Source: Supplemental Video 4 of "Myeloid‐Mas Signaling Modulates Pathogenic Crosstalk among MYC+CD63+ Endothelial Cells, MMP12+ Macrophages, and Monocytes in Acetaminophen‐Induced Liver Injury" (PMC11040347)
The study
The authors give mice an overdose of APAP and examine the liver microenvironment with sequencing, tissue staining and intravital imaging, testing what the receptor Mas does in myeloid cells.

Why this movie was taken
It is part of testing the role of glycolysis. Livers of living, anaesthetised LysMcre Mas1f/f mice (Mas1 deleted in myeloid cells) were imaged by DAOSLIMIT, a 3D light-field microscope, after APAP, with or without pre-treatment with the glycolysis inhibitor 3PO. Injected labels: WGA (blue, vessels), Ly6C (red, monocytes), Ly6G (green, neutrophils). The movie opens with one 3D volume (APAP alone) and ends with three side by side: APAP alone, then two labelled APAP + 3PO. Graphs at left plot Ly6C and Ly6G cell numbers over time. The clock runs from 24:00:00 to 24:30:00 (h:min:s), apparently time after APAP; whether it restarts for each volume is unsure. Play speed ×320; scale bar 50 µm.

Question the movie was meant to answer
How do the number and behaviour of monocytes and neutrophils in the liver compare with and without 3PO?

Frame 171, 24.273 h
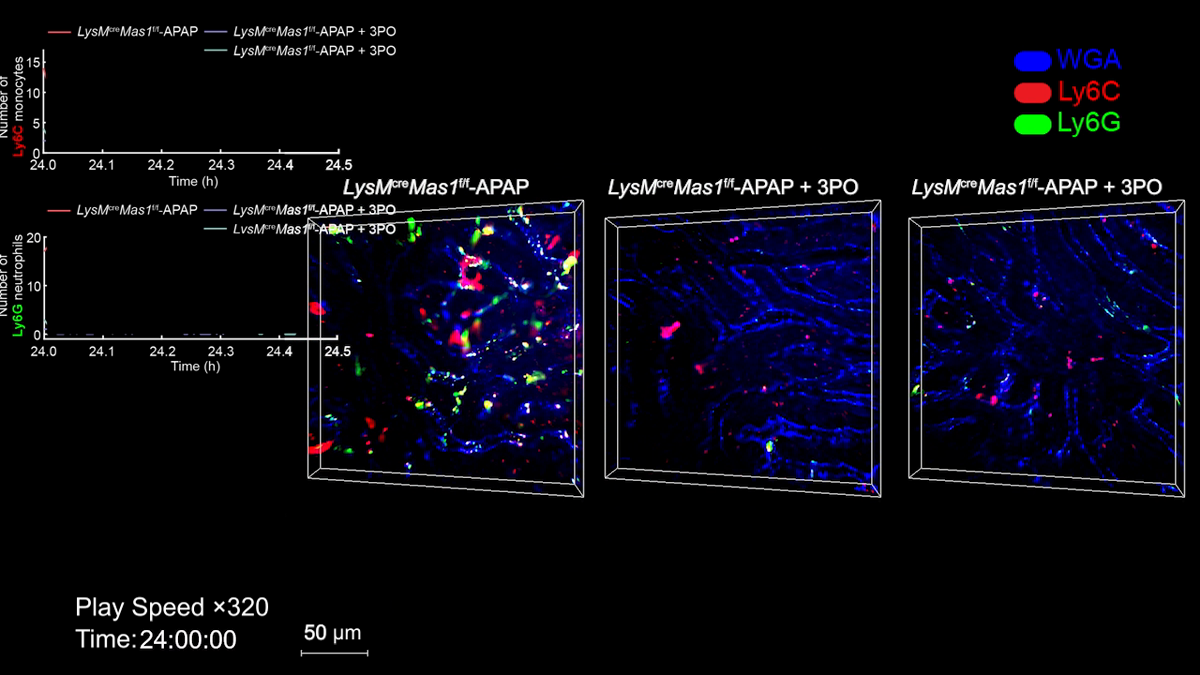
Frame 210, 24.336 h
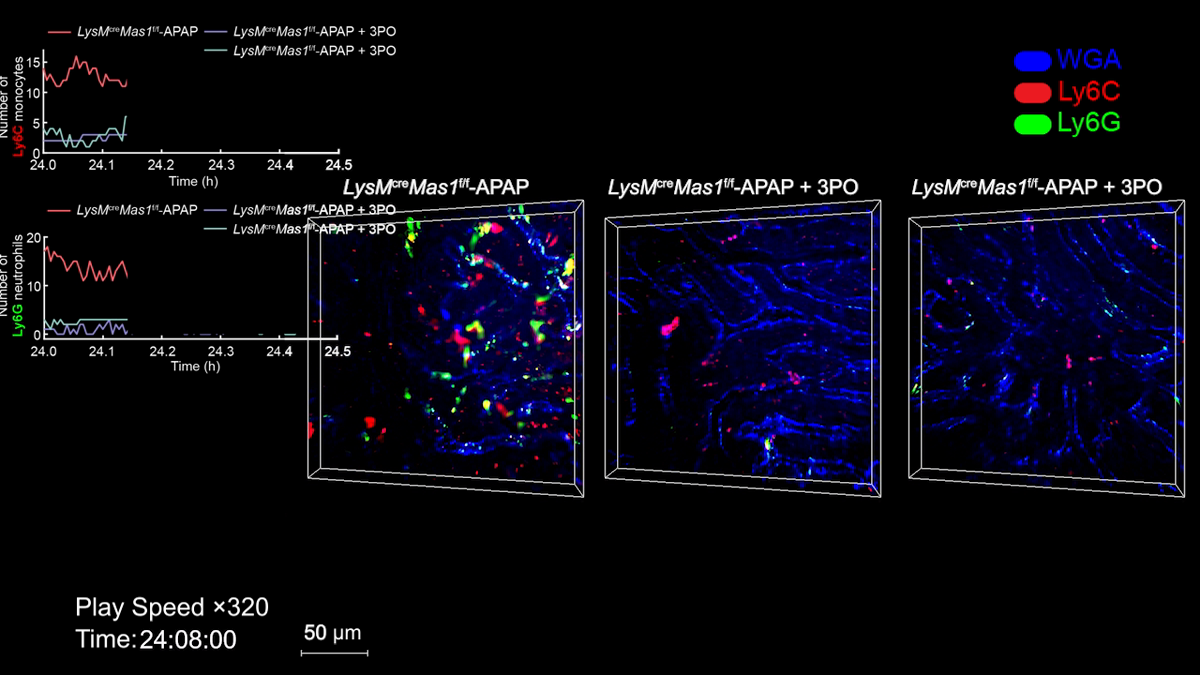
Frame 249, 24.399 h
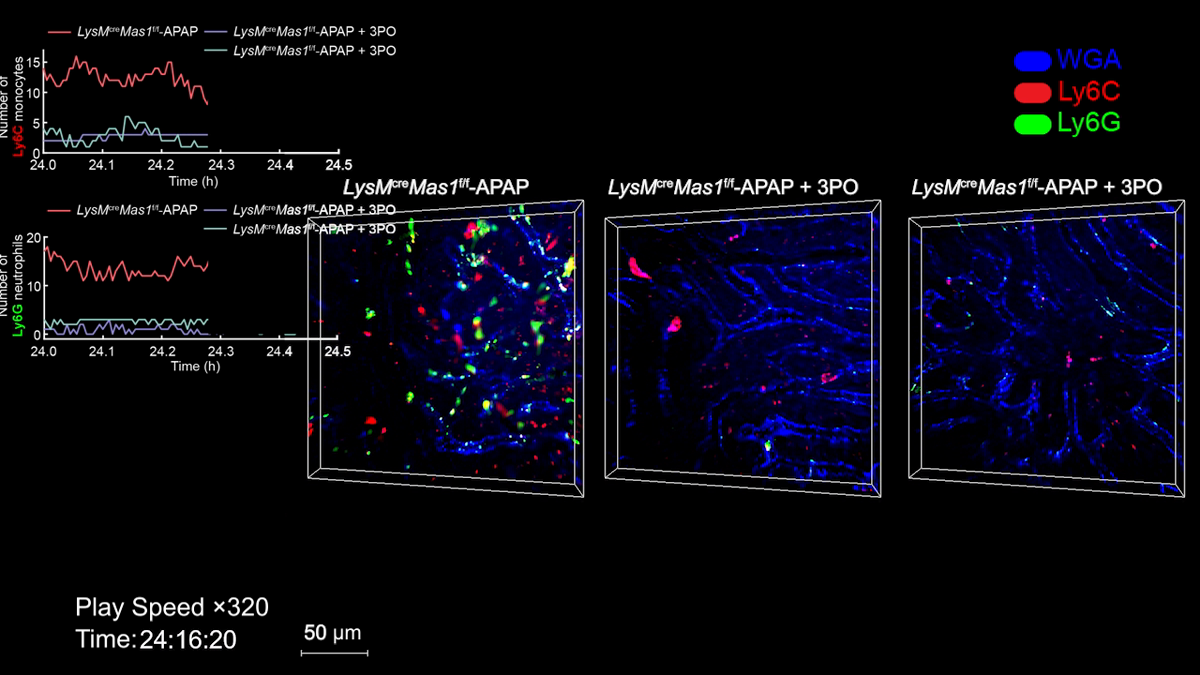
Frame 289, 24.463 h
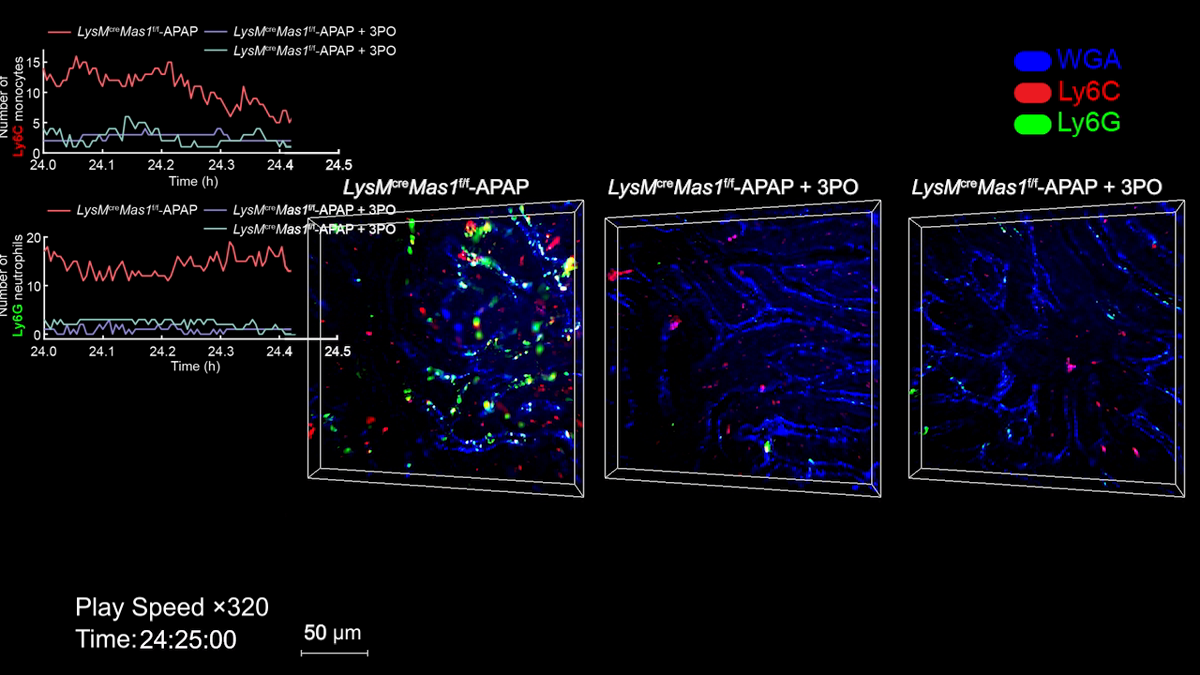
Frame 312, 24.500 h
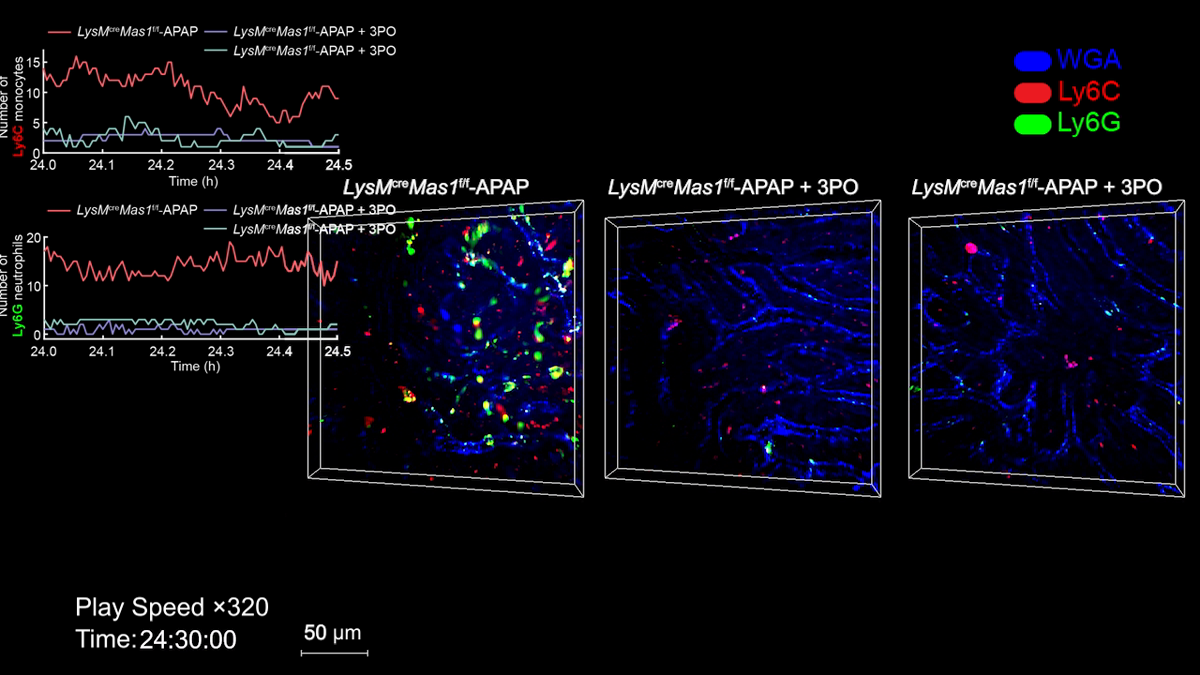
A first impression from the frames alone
Neutrophils are already scarce when 3PO imaging starts, in livers with unusually continuous sinusoids. Seen: Ly6G stays at 0-3 in both 3PO volumes against roughly 10-19 without the drug, with no downward trend. WGA outlines long, continuous sinusoids in both 3PO volumes, whereas in APAP alone the vessels are broken, dotted or faint on one side. Inference: the decisive step came before 24 h, so 3PO may have limited hepatocyte or endothelial injury, or endothelial adhesion, rather than leukocyte movement. Different lobular zones or imaging depths could also make the vessels look different.

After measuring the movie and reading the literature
Few neutrophils in 3PO-treated livers, already reported
In two of two liver fields from mice given a blocker of sugar breakdown around an acetaminophen overdose, neutrophils were scarce from the first image, which the paper already plots alongside near-absent liver damage; the tidier-looking vessels do not mark protection, because vessels in the nine fields measured overlap between injured and uninjured livers.

An acetaminophen overdose kills hepatocytes and draws leukocytes into the sinusoids. Here one APAP volume is compared with two that also received 3PO. The first reader saw few neutrophils from the start and unusually continuous sinusoids, and inferred that 3PO acted before 24 h. The movie cannot test that cause: it starts at 24 h, shows no injury, and its lobular zones are unknown.

The neutrophil difference is seen in two of two 3PO volumes: plotted means are 14 without and 1.1 and 2.2 with 3PO; my blob counts give 17 against 1 and 0. 'No downward trend' holds for only one of the two traces.

The vessel difference is seen in these three fields. The fraction of WGA outline in pieces longer than 40 um is 0.58 without and 0.77 and 0.75 with 3PO. Part of it comes from the dark left side of the APAP field and from cells covering vessels. After brightness matching it is 0.70 against 0.79 and 0.81, so it does not vanish.

As a sign of protection it nevertheless fails. Across nine fields in three movies, five of injured conditions average 0.77 and four uninjured or protected 0.75 (brightness-matched). A second LysMcre Mas1f/f-APAP field, rich in neutrophils, scores 0.77; untreated WT scores 0.71. The measure works: artificial gaps lowered it in all nine. Its correlation with neutrophil number is weakly negative (-0.38, P=0.32), and the Mas1-/- field fits the reader's idea, so nine small random fields cannot rule out a modest link. Injury was assigned by condition from other mice.

The paper already supplies the early-protection reading. 3PO was dosed 16 h before and 2 and 10 h after APAP. In this genotype necrosis falls from about 55% to near zero and ALT from about 310 to 25; Fig. 4G plots the same leukocyte traces. In Mas1-/- mice GSH rises, the authors say APAP metabolism is affected, and dosing from 2 h still protects. CYP2E1 is unchanged and no adducts are shown, so less toxic metabolite is not proven.

My inference, about 0.8, is that lower injury before 24 h mainly explains the low counts. It is not certain: the Mas1f/f-APAP field has only 1-4 neutrophils although that genotype shows about 32% necrosis. 3PO also suppresses endothelial adhesion molecules off target in culture, a contributor untested here.

Nothing dependable is left as new. The nearest paper is the source itself; the vessel remark is absent from what I read, but the evidence does not carry it.

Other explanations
(1) Sinusoid continuity marks 3PO protection: about 0.25 as main cause of the vessel difference. For: APAP impairs sinusoids (PMC2410252); brightness matching leaves a gap; weak negative correlation with neutrophils. Against: 3 of 5 injured-condition fields score 0.77-0.85 and 2 of 4 uninjured/protected fields 0.69-0.71. The second LysMcre Mas1f/f-APAP field, same genotype and insult, scores 0.77.
(2) Direct effect on endothelial adhesion or leukocytes, separate from injury: about 0.12 as main cause of low counts, more as a contributor. For: 3PO lowers VCAM-1 and E-selectin in cultured human endothelium, apparently off target. Against: necrosis is nearly absent, so little recruitment is expected anyway. Untested here.
(3) Sampling: about 0.05. Random regions of about 200 x 200 x 15 um, one APAP and two 3PO volumes. Against: two of two 3PO fields agree, and a second LysMcre Mas1f/f-APAP field also holds about 6-16 neutrophils.
(4) Failed Ly6G label or display scaling: about 0.03. A bright green cell is seen in 3PO volume a and monocytes in both.

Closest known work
Nearest: PMC11040347 (source, opened): same counts, injury, altered metabolism and delayed dosing; only vessel continuity is unmeasured there, and my measurement gives no reliable finding to add. PMC2410252 (opened): in live mice APAP cuts perfused centrilobular sinusoids, by 38% at 6 h, with no significant change in adherent leukocytes to 12 h; no 3PO, no WGA, not 24 h. PMC7055879 (passages opened): 3PO suppresses endothelial NF-kB and adhesion molecules independently of PFKFB3, and cites reduced leukocyte infiltration in colitis and dermatitis; cultured human cells, not liver. PMC7295051 (passages opened): APAP harms vascular integrity on multiphoton imaging; no glycolysis inhibitor. PMC12060009 and PMC2410261: abstract openings only, not opened.

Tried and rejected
Measurements against my reading: the vessel gap survives three thresholds and brightness matching; the cell mask explains it only in part (0.68 and 0.72 remain above 0.58); Mas1-/- APAP is low, as the first reader would predict; correlation with neutrophils is negative, though weak and not significant. Nine fields could miss a moderate link.
Artefacts rejected: render size (0.51-0.59 in both views), frozen frames, drift in Video 4 (under about 2.5 px). In Video 3 Mas1f/f drifts up to 40 px, so single frames are used, not its time median. An insensitive metric: rejected, artificial gaps lower it in 9 of 9 fields.
Injury in a check is assigned by condition from histology in other mice, not seen in the imaged field, and neutrophil numbers there are approximate readings of the plots. DMSO vehicle: the control received solvent by Fig. 4G and Table S1; literature searches found nothing decisive. Limits: compressed oblique renders, my own thresholds, zone unknown. Not runnable here: adducts, early time points, dextran perfusion, myeloid-only glycolysis block, zone-matched replicate mice.

